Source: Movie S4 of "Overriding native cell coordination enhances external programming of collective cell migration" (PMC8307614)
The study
The authors grow primary mouse skin keratinocytes, tune cell-cell adhesion through the calcium level in the medium, apply a direct-current electric field in a bioreactor as an external migration cue (electrotaxis), and film how the cells and tissues respond.

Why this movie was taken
Most of the paper's movies show confluent monolayers; this one shows sparsely plated cells, called single cells in the caption although groups of touching cells are also in view, for comparison. Phase contrast, no fluorescent marker. Two panels: top, cells cultured and stimulated in medium calcium (0.3 mM); bottom, high calcium (1.0 mM). The field is 2 V/cm; in the paper it runs along the horizontal axis, but its direction is not marked in the frames. The red circle beside the clock indicates stimulation is on (as in the paper's other movies) and is present in the first and last frames. One frame every 10 min, clock from 0 to 230 min. Scale bar (white, bottom right) 100 µm.

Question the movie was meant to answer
How do sparse keratinocytes at the two calcium levels behave, in movement, shape and attachment, during electrical stimulation?

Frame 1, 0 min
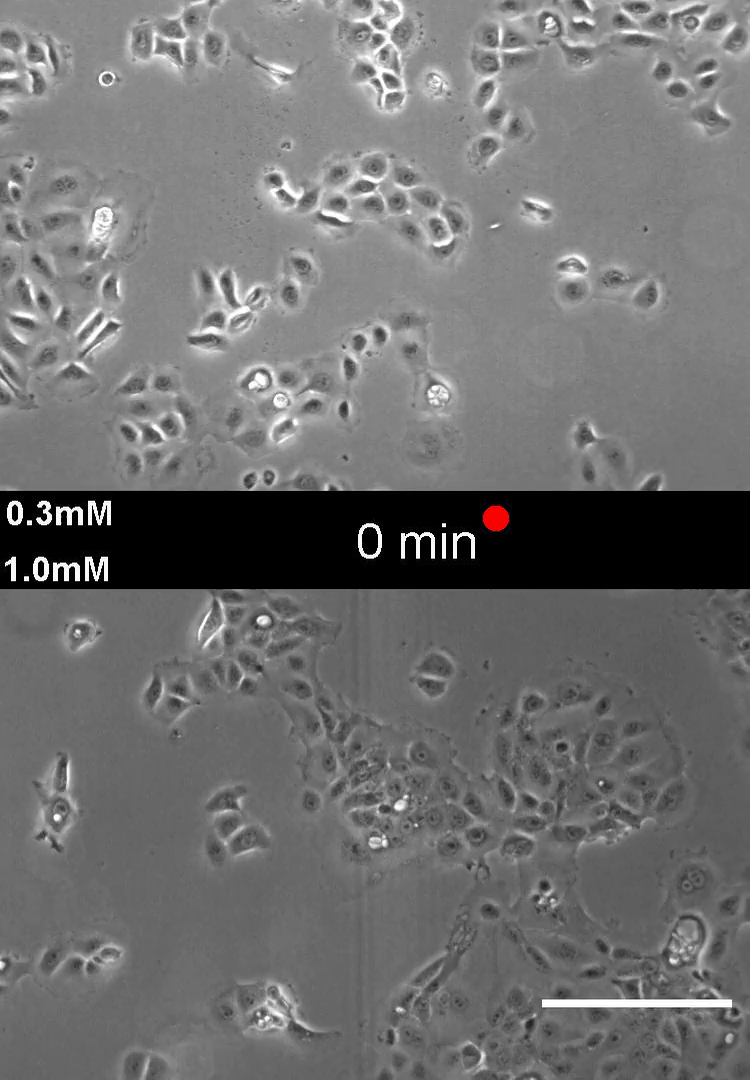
These are basal-type skin keratinocytes crawling on a dish. Each cell can push out an actin-driven lamellipodium, grip the substrate through integrins and pull its body forward, while cadherins couple it to neighbours. Cadherins need extracellular calcium to bind, so 1.0 mM should give stronger junctions than 0.3 mM; in keratinocytes, raised calcium also promotes differentiation. From other work, human keratinocytes in a DC field head for the cathode (PMC5756539), probably because charged membrane proteins or receptors redistribute and bias PI3K and Rac signalling to one side. At 2 V/cm, a 20 µm cell spans only about 4 mV. The experiment asks whether cells with few neighbours can follow that cue, and whether adhesion holds them back.

At the start, neither population shows a shared front-rear direction, as expected if the field has only just begun to act. At 0.3 mM, cells sit mostly in small, loose groups, many compact with bright phase edges that suggest thick, weakly spread bodies, beside a few broad, flat cells and one larger sheet that runs out of the field. At 1.0 mM, many cells already form larger, flatter islands edged by thin lamellae, with a two-cell pair, a four-cell group and a few small clusters nearby. That fits stronger cohesion, but local density differs too, and few cells in either panel are truly single.

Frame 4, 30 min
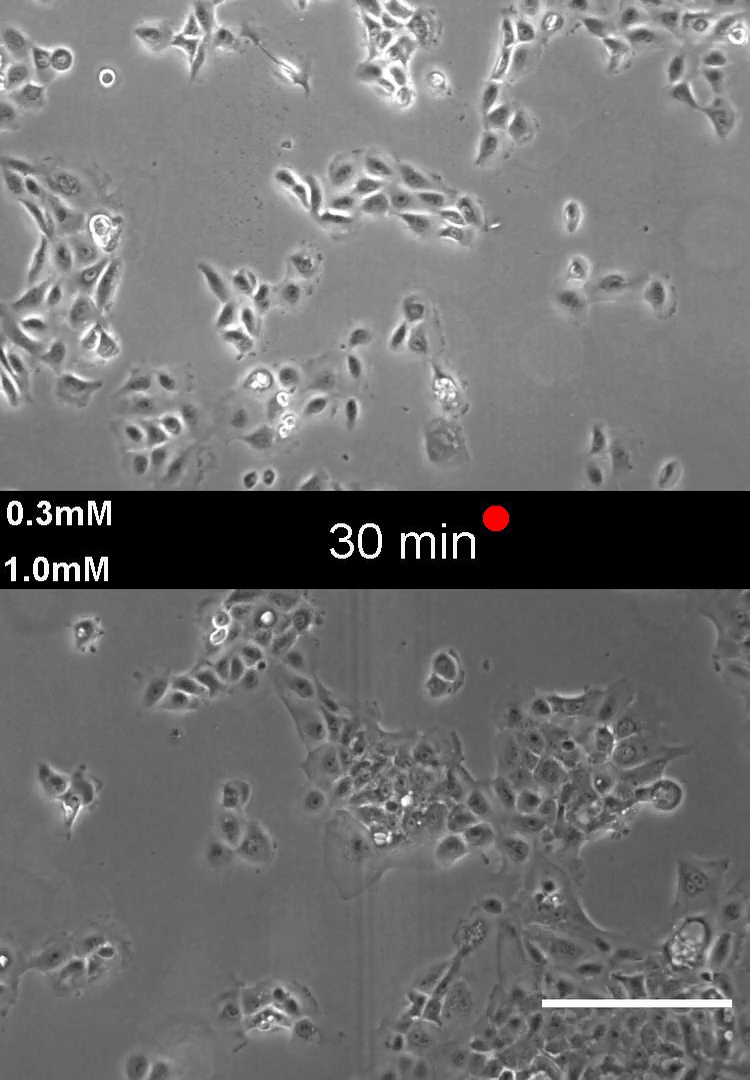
The cells start to answer the field within this half hour, sooner and more strongly at 0.3 mM. In the first 10 min neither population drifts as a whole (about 0.3 and 0.0 µm on average), so the bias builds up rather than being present at once. At 0.3 mM the mean step toward one side then rises to about 1.4 and 1.9 µm per 10 min while fixed debris stays put, and a small isolated cell gains nearly 20 µm. At 1.0 mM the same mean step reaches only about 0.7 µm per 10 min. A lag of this size would suit receptor redistribution and actin rebuilding, with strong junctions or differentiation slowing the turn at high calcium, but nothing here reports those steps.

At 1.0 mM the large islands remodel their edges in opposing ways. One island loses its broad outer lamella on the favoured side, leaving a spike and a rounded cell, while the adjoining island spreads a thin sheet from the opposite flank. Myosin contraction transmitted through junctions could explain the pull-back, though the field or ordinary edge turnover could too. A broad front lamella also withdraws from the larger 0.3 mM sheet, so this is not specific to high calcium.

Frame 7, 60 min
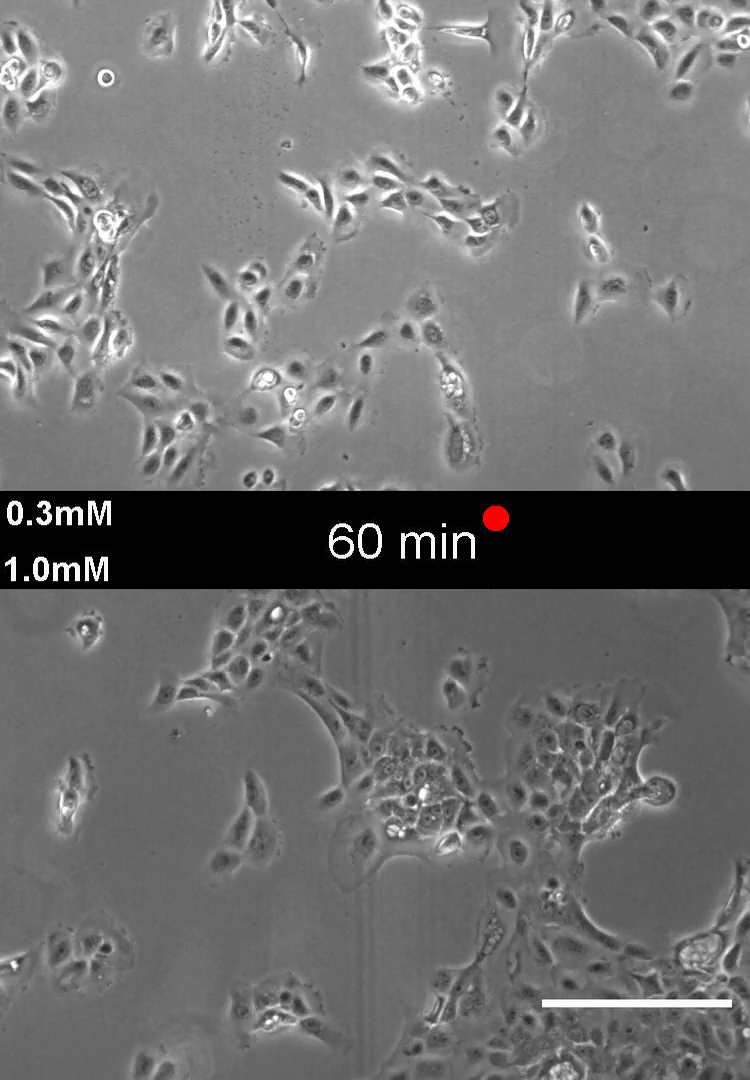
The high-calcium cells now catch up, so both populations share a direction: the mean step at 1.0 mM rises from about 0.7 to 1.6 µm per 10 min by 50 min, while 0.3 mM cells hold near 1.9. At 0.3 mM, the central chain's leading cell fans out a broad lamella toward the favoured side, and the small isolated cells gain roughly 10 µm. Field-biased Rac activity could be stabilising such fronts while myosin retracts the rears. The larger 0.3 mM sheet behaves differently: its front cells crowd into a narrow, phase-bright ridge, probably because followers press forward while the leaders have lost their lamella.

At 1.0 mM, the four-cell group and the isolated pair stretch into columns across the favoured direction, a shape reported for many cell types in electric fields (PMC12193095). The islands move about as fast on average as the small groups, so cohesion is not stopping either, but they strain unevenly. The central island's interior shifts about 10 µm, yet its old rear lamella stays spread and its connecting strand tightens into a smooth concave arc. The neighbouring island's leading spike retracts, probably because junction-linked actomyosin cables put these edges under tension.

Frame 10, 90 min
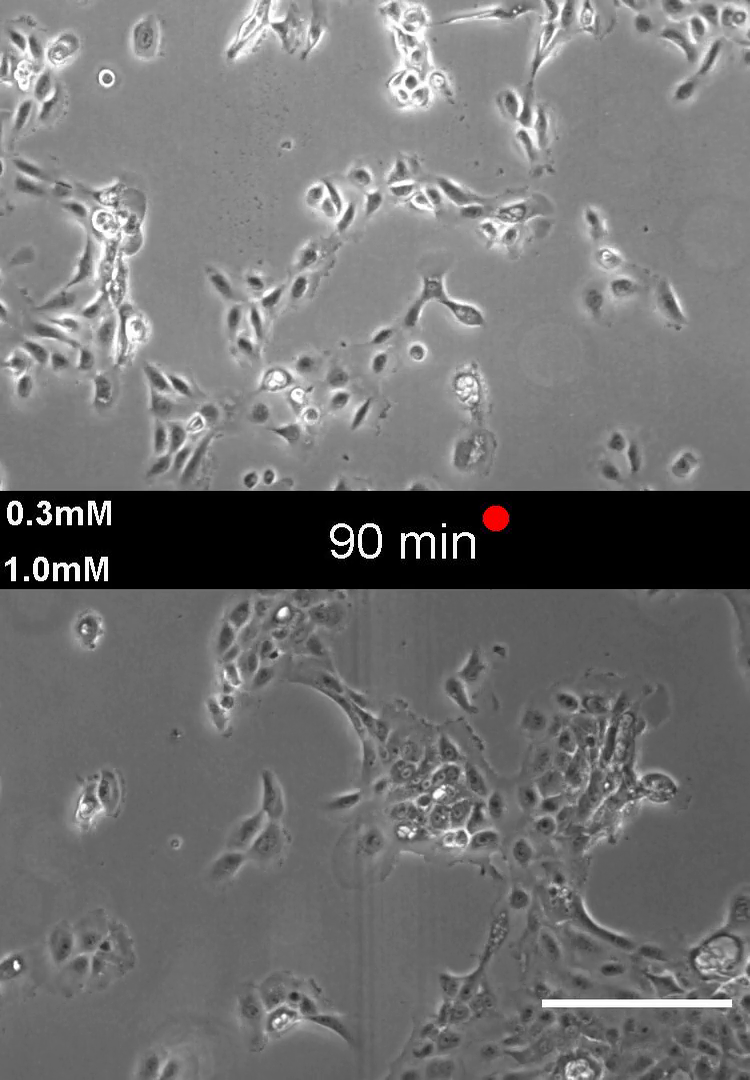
The cells keep a steady pace toward the favoured side, but the fronts of large groups now jam while some rears stay anchored. At 0.3 mM, the big sheet's leading cells pile into a bright, blebbed ridge whose upper end barely advances as a gap opens among the cells behind. In the companion medium-calcium monolayer movie a death dye collects along the leading edge over a similar period, so damage is possible here, though no dye was used. The central chain instead travels as a unit: its leader gains about 15 µm and its rear cell rounds up and is drawn forward. Lower down, a cell stretches a thin tether to a vacuolated neighbour, loses it between 80 and 90 min and pulls into a teardrop. A round cell on bare substrate shifts about 40 µm in 10 min, probably loose and drifting.

At 1.0 mM, the upper island's trailing tail lags until 80 min, then recoils about 25 µm, suggesting abrupt rear de-adhesion under myosin tension. The small pair advances roughly 10 µm behind a crescent lamella, but the rear cell of the four-cell group barely moves. The central island's rear lamella stays anchored, and the neighbouring island's front cells pack into a column across the favoured direction. Cohesion and substrate grip could both cause this drag; phase contrast cannot separate them.

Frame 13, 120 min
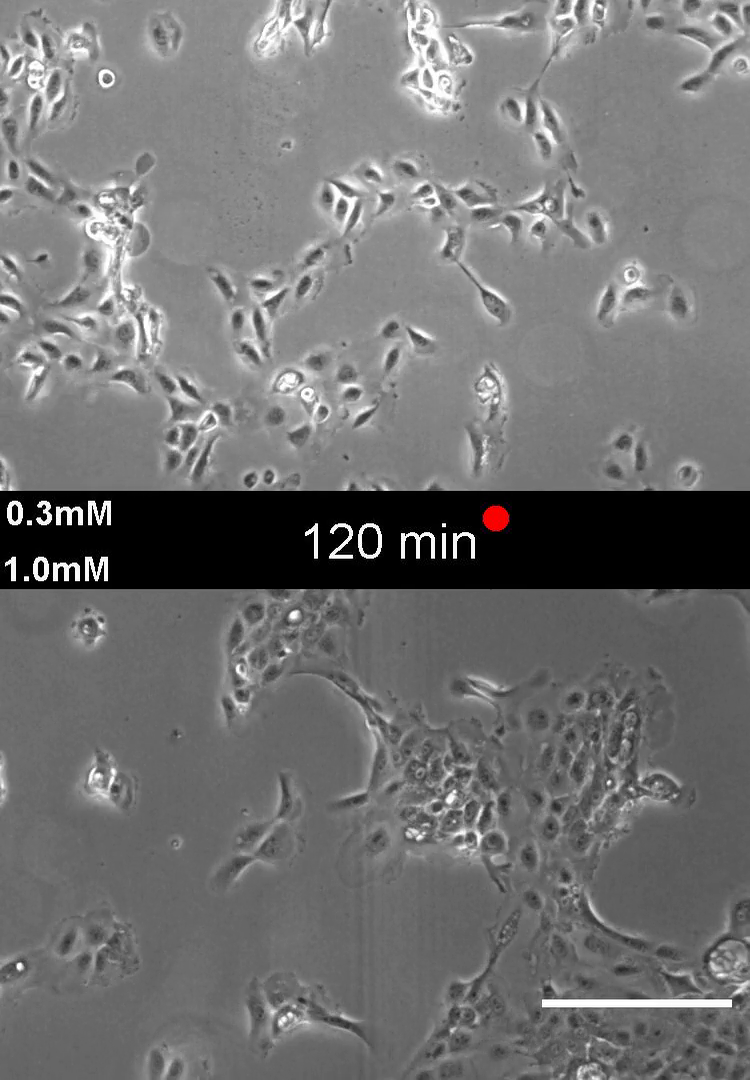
The cells keep gaining ground, but junctions now shape what they do: contacts at 0.3 mM stretch, break or re-form, while those at 1.0 mM mostly hold. At 0.3 mM, a branched trio sheds one cell by 100 min, and by 120 min the freed cell has spread a new front toward the favoured side. The remaining two draw out a thin tether as one advances roughly 15 µm and the other moves toward the central chain. That chain's leader gains about 20 µm, but its single fan breaks into several arms as it meets neighbours, possibly because contact locally suppresses Rac-driven protrusion. The big sheet's ridge stays jammed, and its trailing flank makes contact with the cluster beside it. The suspected loose round cell vanishes between 100 and 110 min, supporting drift.

At 1.0 mM, the four-cell group lengthens because its front cell advances while the rear cell stays put, and the isolated pair's rear stretches at 110 min, then recoils. Another pair turns from crosswise to aligned and extends toward the neighbouring island. The central island's rear lamella remains anchored as its opposite flank closes on that island.

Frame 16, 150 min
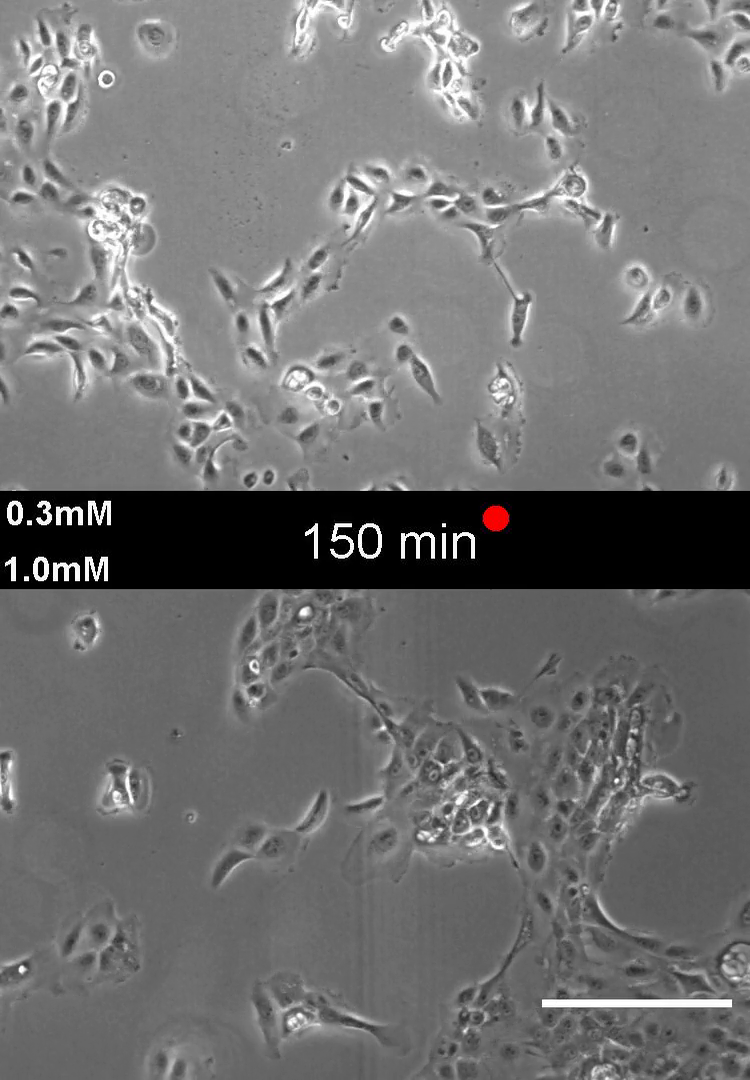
The cells continue their biased migration, and tension within groups increasingly appears to set their shape alongside the field. At 0.3 mM, small groups advance only about 5–10 µm. The cell hanging off the central chain swings forward roughly 13 µm and turns crosswise without losing its thin tether, so some medium-calcium contacts bear sustained load. Another tether, below the upper group, disappears between 140 and 150 min, as a nearby elongated cell loses its long tail. Near the chain's front, one cell rounds up with taut arms; contractile detachment or early mitosis could explain this.

At 1.0 mM, the four-cell group holds together as its crescent-shaped front cell gains about 15 µm ahead of two middle cells and a fixed rear cell, its link to them drawn thin. The lower cluster similarly stretches toward the favoured side. The central island's rear lamella stays anchored, but the arc above it withdraws, probably through actomyosin contraction. The pair extending toward the neighbouring island collapses its front into a narrow spike after 140 min, so high calcium does not guarantee stable protrusions.

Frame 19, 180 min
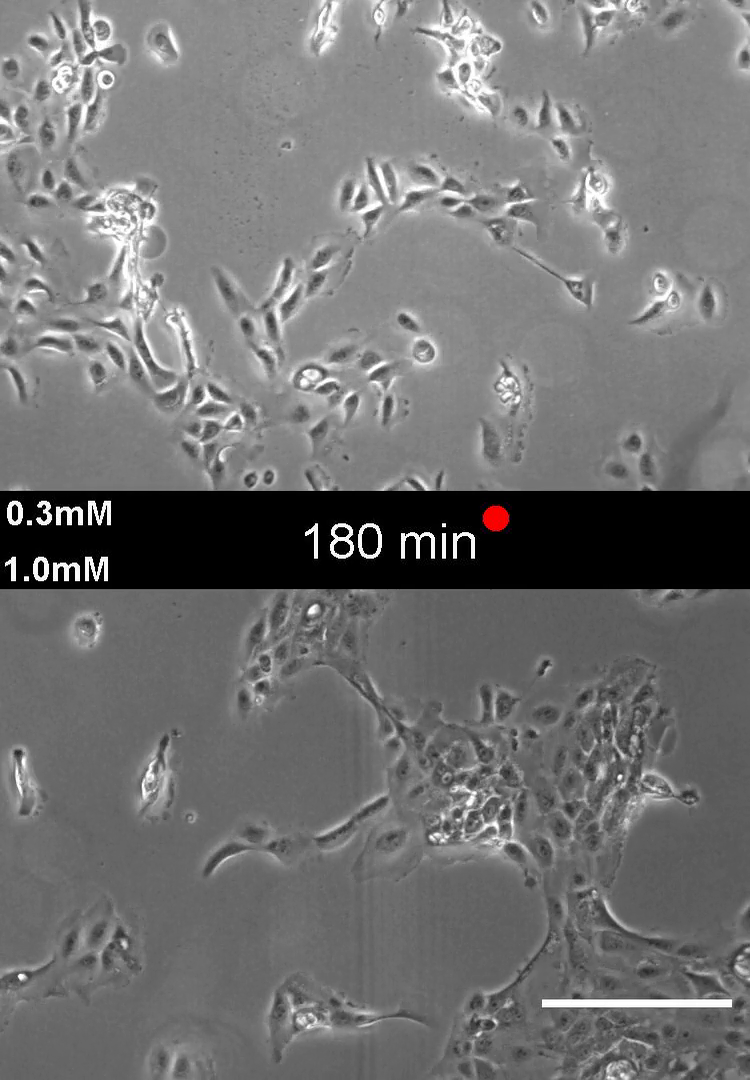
The cells keep moving toward the favoured side, but the high-calcium cells have slowed: the mean step at 1.0 mM falls to about 1.1 µm per 10 min by 180 min, while 0.3 mM cells hold near 2.1. Strain that builds inside the cohesive islands could explain the slowing, though this is a guess. At 0.3 mM, the central chain's front cells pull their connecting arms free by 170 min and advance roughly 10 µm as a separate group, probably because weak cadherin contacts fail under traction. Yet the tethered cell swings forward about 30 µm, compacts, then spreads a new front by 180 min with its tether intact, and the big sheet's flank stays joined to the neighbouring cluster, so failure is not uniform. Below the tether, an elongated cell rounds up by 170 min, consistent with early mitosis or loss of adhesion.

At 1.0 mM, the four-cell group's front cell reaches an elongated cell beside the central island, and by 180 min they form one continuous strand, while the group's rear stays put. The central and neighbouring islands abut broadly. The isolated pair gains about 15 µm but narrows crosswise, and the lower cluster's front lamella thins to a spike as its rear inches forward. The central island's rear lamella finally creeps about 5 µm, so it is slow rather than fixed.

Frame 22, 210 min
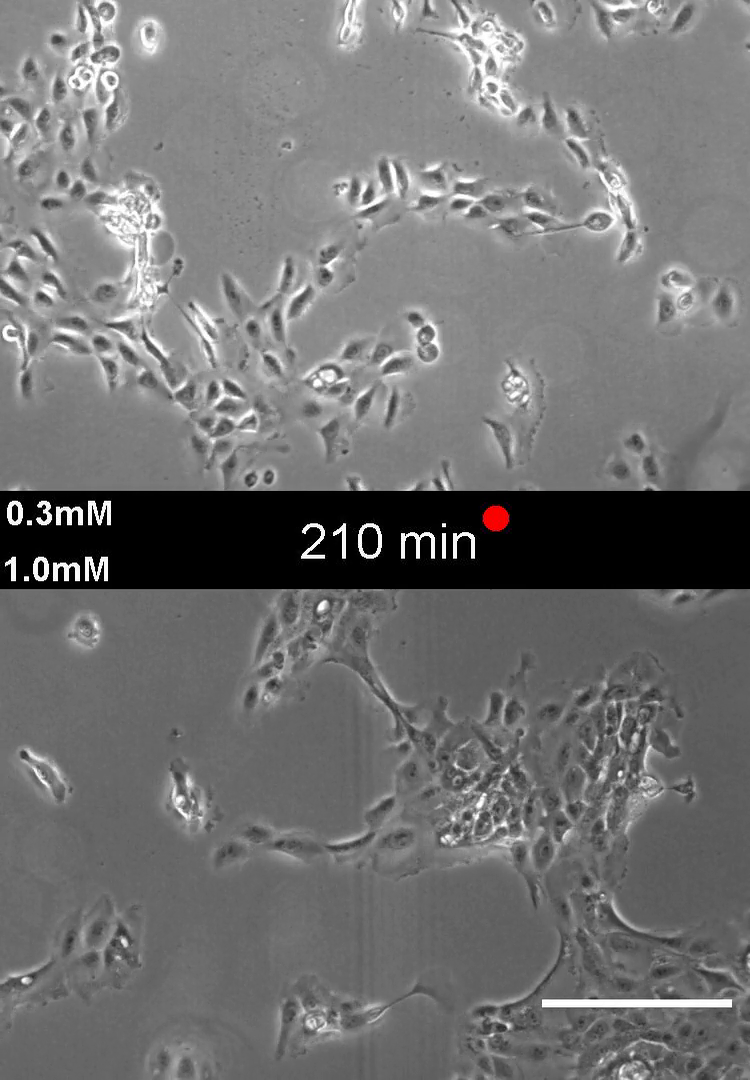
The cells keep their directed crawl, and medium-calcium groups join as well as split. At 0.3 mM, the tethered cell rounds by 190 min, swings roughly 35 µm mainly across the favoured direction, and meets the neighbouring chain while keeping its tether. Contractile recoil of its attachments probably moves it more than electrotaxis does. Below the chain, the rounded cell elongates by 200 min and becomes two touching round cells by 210 min, supporting mitosis and showing that cells can divide during stimulation. Most small groups gain about 5–10 µm.

At 1.0 mM, the strand holds as its rear cell shortens from a crescent to an oval and its tail creeps forward; the central island's rear lamella also withdraws, so both anchors are yielding. The isolated pair, now drawn into one narrow body, advances about 15 µm, and a narrow single cell behind it gains about 10 µm; both turn oblique. The lower cluster's spike re-expands into a small lamella. At the neighbouring island's leading side, the neck joining a small protruding body thins to a thread, so traction there is thinning the front rather than pulling the island along.

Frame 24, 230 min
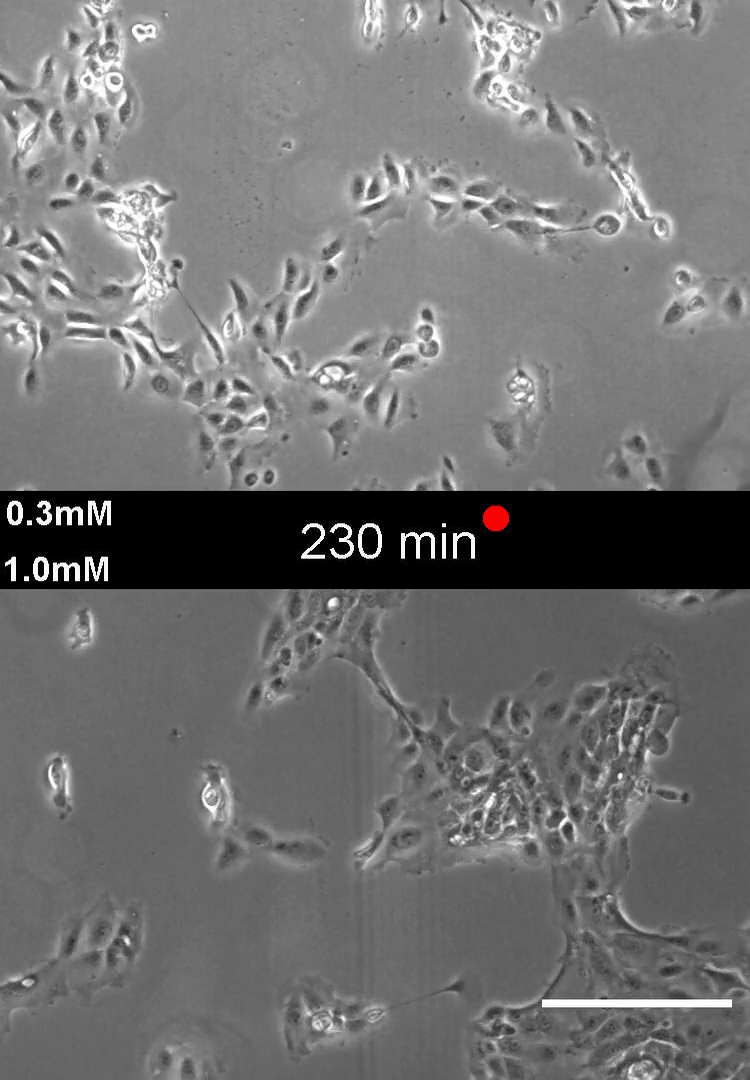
The cells are still crawling toward the favoured side when the record ends, but a high-calcium group now breaks under load. At 1.0 mM, the strand holds at 220 min and snaps by 230 min. The cell that recoils against the central island is the four-cell group's own front cell, so the group has lost its leader to the island and three cells stay behind. The rear cell barely moves, so traction probably built up until the older junction behind the leader gave way while its newer contact with the island held. Stronger adhesion therefore does not prevent rupture. The isolated pair advances about 15 µm, turns crosswise and reaches the three cells' rear, while the lower cluster's front advances on a thinning process and its body stays behind. At the neighbouring island's leading side, the thinned neck parts by 220 min and frees a small elongated body.

At 0.3 mM, two parallel spindle cells separate: one shortens and moves roughly 15 µm, while its partner stays held by a long tail anchored in the sheet's jammed ridge. The tethered cell keeps its tether but appears to part from the neighbouring chain, whose end cell rounds and shifts about 20 µm forward. The daughter pair remains compact. Without a field-off period here, attributing the bias to electrotaxis remains an inference, though companion monolayers do not drift until their field is on.

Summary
Keratinocytes crawl by coupling lamellipodial protrusion to integrin grip and myosin-driven rear retraction. Cadherins pass the resulting forces between neighbours. In the first 10 min neither population drifts. At 0.3 mM the mean step toward one side reaches about 1.9 µm per 10 min by 30 min and then holds near 2. At 1.0 mM it takes until about 50 min to reach 1.6, and falls to about 1.1 late on. Small groups at both levels show fronts, and many bodies lengthen crosswise by 60 min. From 60–90 min attachment shapes progress. At 0.3 mM contacts stretch, break and re-form: chain fronts separate by 170 min, yet one tether persists, and the largest sheet's front jams into a bright, blebbed ridge. At 1.0 mM islands hold together over slowly yielding rear lamellae. The front cell of a four-cell group joins the central island's edge by 180 min and tears away from its own followers by 230 min. Summed mean steps come to about 43 µm at 0.3 mM and 28 µm at 1.0 mM; one 1.0 mM pair gains about 80 µm. The common direction fits electrotaxis, probably through field-biased Rac and PI3K signalling, although no signalling was imaged.

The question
The movie answers this partly. Movement: sparse cells at both calcium levels drift toward the same side (0 against 60 and 230 min), so high calcium does not abolish directed migration; the response starts later and runs slower there. Shape: many small groups lengthen crosswise, most clearly near 60 min, and the 1.0 mM island's front cells do so increasingly to 230 min, while the 0.3 mM central chain does not. Attachment: 0.3 mM contacts remodel and break more often (120, 180 min); 1.0 mM contacts mostly hold but can rupture (180 against 230 min), and island rears lag. Few cells are truly single, density differs between panels, and there is one field of view per condition. There is no field-off period or marked direction here, although the companion monolayers barely drift in their field-off hour and move once the field is on, again more slowly to start at 1.0 mM. The movie therefore cannot isolate adhesion from substrate grip, density or differentiation as the cause of the speed difference.

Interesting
1. Many cells lengthen across the direction of travel, as reported for other cells in electric fields (PMC12193095). In the small groups the alignment rises by 60 min and then fluctuates; at the front of one 1.0 mM island it keeps growing, where crowding could add to it. I am fairly confident of the shape, unsure of the cause. Test: rotate or reverse the field and measure cell-axis angle, with myosin or Rac inhibition.

2. Small 1.0 mM units differ sharply: a two-cell pair travels about 80 µm, mostly after 60 min, while a lone cell near the upper island barely moves from 0 to 230 min. A neighbour is not essential, because a narrow single cell that enters behind the pair also advances. Calcium-induced differentiation or poor viability could silence some cells. The difference is clear, but rests on very few cells. Test: image differentiation and viability reporters during stimulation, and track many isolated cells.

3. One 0.3 mM cell rounds by 170–180 min and becomes two touching round cells by 210 min that remain together at 230 min. This is probably division, so rounding may temporarily take cells out of directed migration. Confidence is moderate. Test: a histone reporter with tracking of daughters, asking when each regains field-aligned polarity.

4. The upper end of the largest 0.3 mM sheet's front gains only about 15 µm in 230 min while cells behind keep coming. Leaders may be damaged, as at the dye-marked leading edge of the companion medium-calcium monolayer, or simply crowded. The jam is clear, its cause is not. Test: add a death dye to sparse and grouped cells in the same field.

